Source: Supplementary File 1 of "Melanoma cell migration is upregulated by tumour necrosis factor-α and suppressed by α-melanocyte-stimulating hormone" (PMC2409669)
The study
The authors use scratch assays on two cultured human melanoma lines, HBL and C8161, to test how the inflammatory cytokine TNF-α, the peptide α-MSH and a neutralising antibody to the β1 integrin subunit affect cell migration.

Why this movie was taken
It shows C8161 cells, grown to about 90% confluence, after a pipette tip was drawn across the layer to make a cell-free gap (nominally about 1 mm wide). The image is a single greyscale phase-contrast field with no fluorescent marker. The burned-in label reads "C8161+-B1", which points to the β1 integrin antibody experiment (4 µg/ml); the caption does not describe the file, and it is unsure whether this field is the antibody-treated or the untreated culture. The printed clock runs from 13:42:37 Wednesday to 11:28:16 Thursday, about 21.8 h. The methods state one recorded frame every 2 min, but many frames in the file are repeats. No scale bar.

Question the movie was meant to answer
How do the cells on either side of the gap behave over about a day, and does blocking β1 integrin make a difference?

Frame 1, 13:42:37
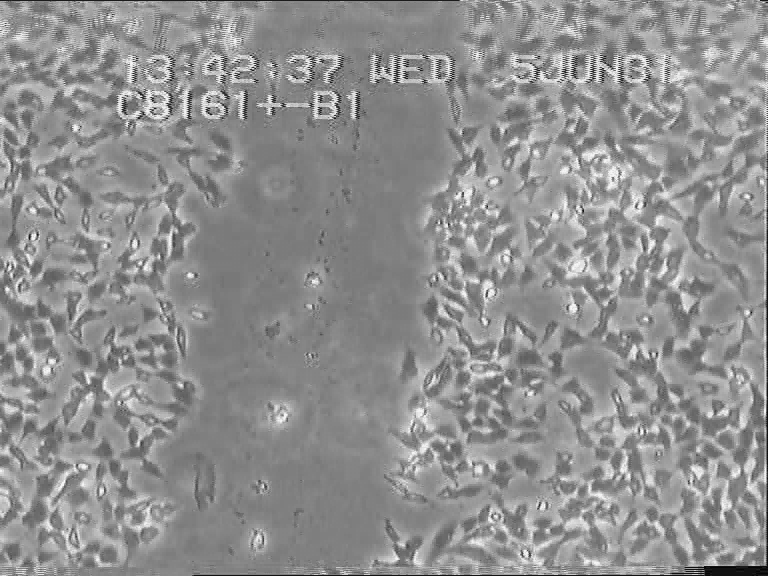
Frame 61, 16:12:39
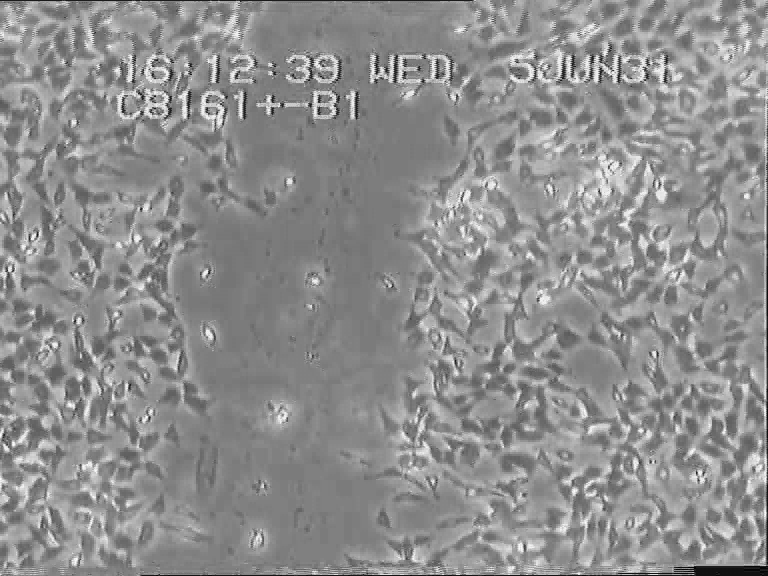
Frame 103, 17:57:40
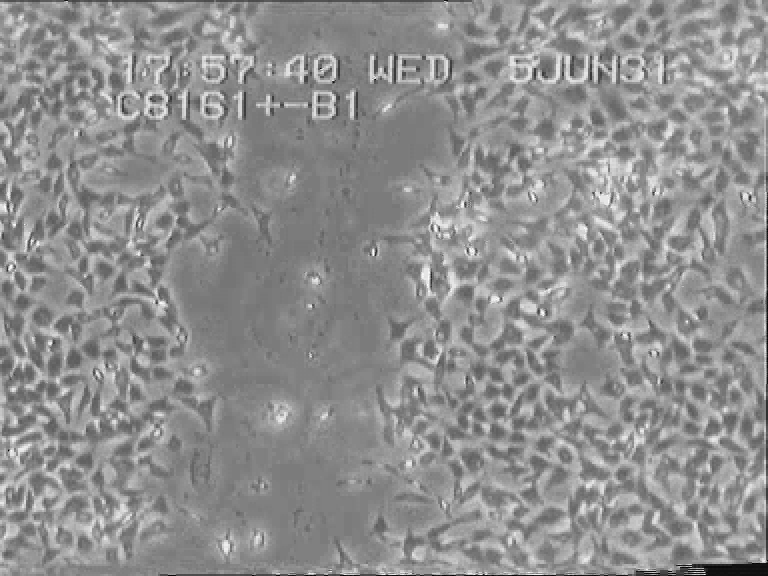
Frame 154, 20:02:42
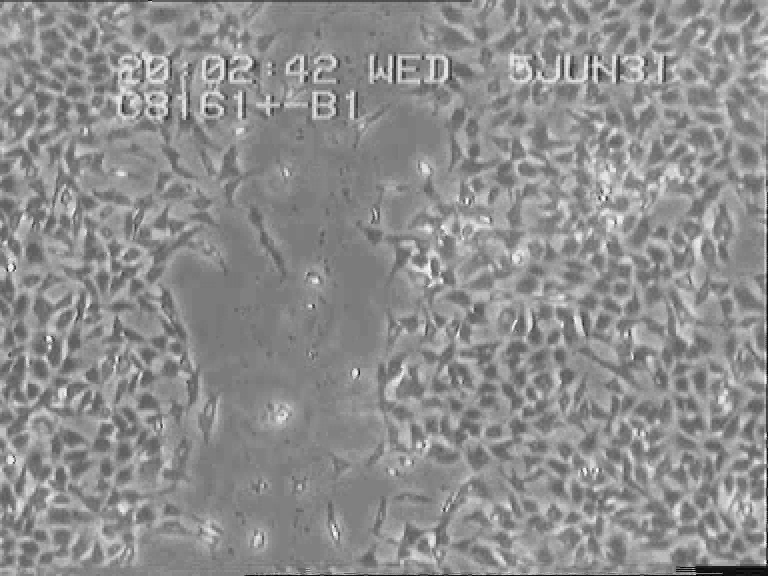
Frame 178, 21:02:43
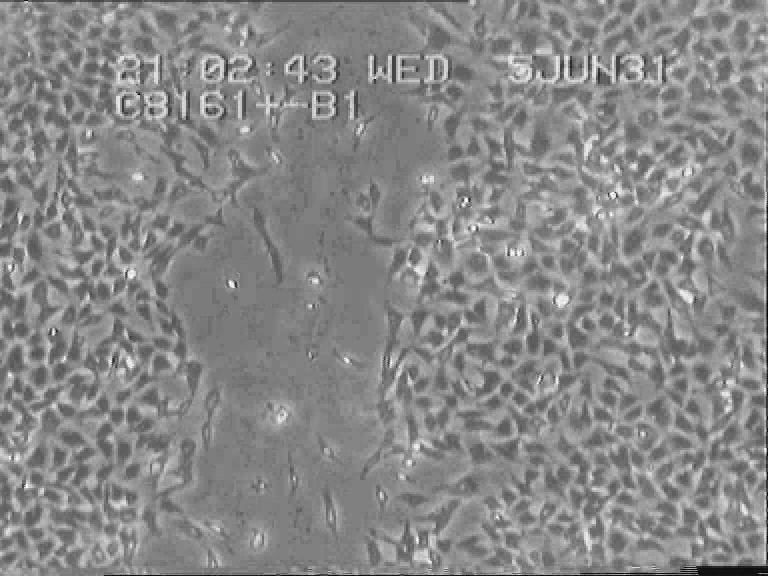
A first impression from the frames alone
Same cell line under one label closes its scratch in two modes: scattered single cells versus flat, continuous spreading. The frames show single spindle and compact C8161 cells seeding the first gap and making and breaking bridges, with a wide bare middle still present at 22:57. In the second culture a nearly continuous left edge and broad flat right-hand cells nearly close the gap by 23:58. Starting gaps look similar. Established: reduced integrin grip can favour compact, individual crawling, while strong grip favours flat lamellae. Inference: β1 blockade in the first culture and working β1 in the second would explain the change of mode as well as speed. Density, time since wounding and focus also differ, and the label does not assign treatment.

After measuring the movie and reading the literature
Lone crawlers versus continuous fronts in two scratches
In one pair of melanoma cultures, by eye about 3-8 lone cells per frame sat in the slower scratch and about 1-3 in the faster one, but both cultures showed both kinds of cell and nothing in the movie proves that the antibody caused the difference.

What could not be tested comes first. No key says which culture had antibody, there is one field per culture, and the count of lone cells was made by eye without blinding. Two automatic counters failed; one gave higher raw counts in the second culture because it counts debris.

The file joins two cultures of the same line, cut at frame 526/527. Their clocks interleave about 22 s apart, so they were most likely filmed alternately in one run, as the paper's two-sample set-up suggests.

The first reader's description is partly right. In the first culture a chain of cells stretches into the gap, parts at about frames 129-137 and leaves a spindle doublet there for hours. Another cell rounds near the edge and respreads alone, and a loose rounded cell elongates in the gap. Those are three followed events, only one of them a break. Four frames of the first gap hold about 3-8 lone cells each; four of the second hold about 1-3, but the second gap was often somewhat narrower. The second culture shows a smooth left border at some frames and flatter cells to the right, together with lone and twisting spindles. Roughness and perimeter do not separate the two. These are shades of one behaviour, not two clean modes.

The first culture is slower overall: 9.8 against 15.3 px/h, or 13.3 against 6.7 h across about 130 to 30 px with contrast normalised. Yet between about 110 and 51 px the two take nearly the same time, so the slowing is not uniform. Flank cells move less in the first over 30 min (medians 2.2-2.8 against 3.6 px), though 10-min medians are equal, and neighbours are no better aligned in the second. A continuous-looking edge is not evidence of collective movement.

Blocked beta1 is a fair candidate. Figure 5A shows slower entry with antibody, so the first culture is probably the treated one (about 70%, inference). But the cultures began unlike: contracted cells and more holes on the first's right flank, fewer on its left. The second has lower contrast and starts out of focus. A much denser culture of unknown treatment closes with continuous fronts, and HBL cells scatter as spindles with no antibody mentioned.

The source paper, the nearest one opened, reports the slowing and not the mode. Related links between integrin function and detachment are in print. What remains is a descriptive difference in one pair. Density-matched wells with isotype control, blinded counts and tracing of each lone cell would decide its cause.

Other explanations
1. Unequal starting sheets (local density, holes, contraction, time since scratch). For: C1 cells look contracted with bare patches at frame 1; the much denser second movie closes with continuous edges; C2 filming starts about 2 h earlier on the clock. Against: crude spot densities are similar, about 25-27 per 10,000 px2 (may saturate), and flank holes differ in opposite directions on the two sides. About 40% as main cause.
2. Counting and speed: unblinded count, C2 frames somewhat narrower, and a gap open longer collects more stragglers. Against: at 108-110 px (frames 253 and 607, near 605) the counts are about 4 and 1-3, a single comparison. About 15%.
3. Optics and video: C2 contrast is lower (s.d. 18-19 against 24-26) and it starts out of focus, so cells look flatter and thin ones may be missed. Against: single C2 spindles are resolved. About 10% as main cause, likely a contributor.
4. Origin by rounding, division or re-attachment instead of leaving the edge. Of 3 C1 events followed, 1 was a chain break, 1 a near-edge cell rounding and respreading, 1 a loose rounded cell elongating. This concerns how cells arrive and can coexist with any cause; the share in all lone cells was not measured.

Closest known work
Nearest opened: PMC2409669 (source; same cells, antibody and probably these cultures). It reports and plots the slowing; what is left is the description of more lone cells in one gap of one pair.
PMC3359283 (passages opened): alpha5beta1-dependent fibronectin matrix holds prostate cancer aggregates together and limits detachment. Same direction; different cells, 3D aggregates.
PMC3390408 (passages opened): Piezo1/Fam38A loss lowers integrin affinity and shifts lung epithelial cells toward an amoeboid-like mode; migration rises there, whereas here it is slower.
PMC4423130 (passages opened): melanoma mesenchymal-amoeboid switching in 3D; no beta1 antibody or scratch in the passages read.
PMC4208362 (search listing only): limits of leading-edge data in scratch assays.
Lead from memory, not found in the search and not counted as evidence: a 2002 study of melanoma explants in which anti-beta1 antibody released individual cells from moving clusters.

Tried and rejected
Island counting: counts debris and came out higher in C2, opposite to the eye count; rejected as a cell count, reported as contrary. Dark-body counting: marks cells inside the sheets. Flow at 10 min with large tiles: zero medians; replaced by smaller tiles at 10 and 30 min. At 10 min the medians are still equal, 1.00 px in all four groups (means 0.97, 1.05 against 1.22, 1.27). Edge roughness and perimeter against width: overlap, no support for two modes. Blinded count, tracking of every lone cell to its origin, and a contrast-matched flow control were not done. Microns not given, no scale bar.

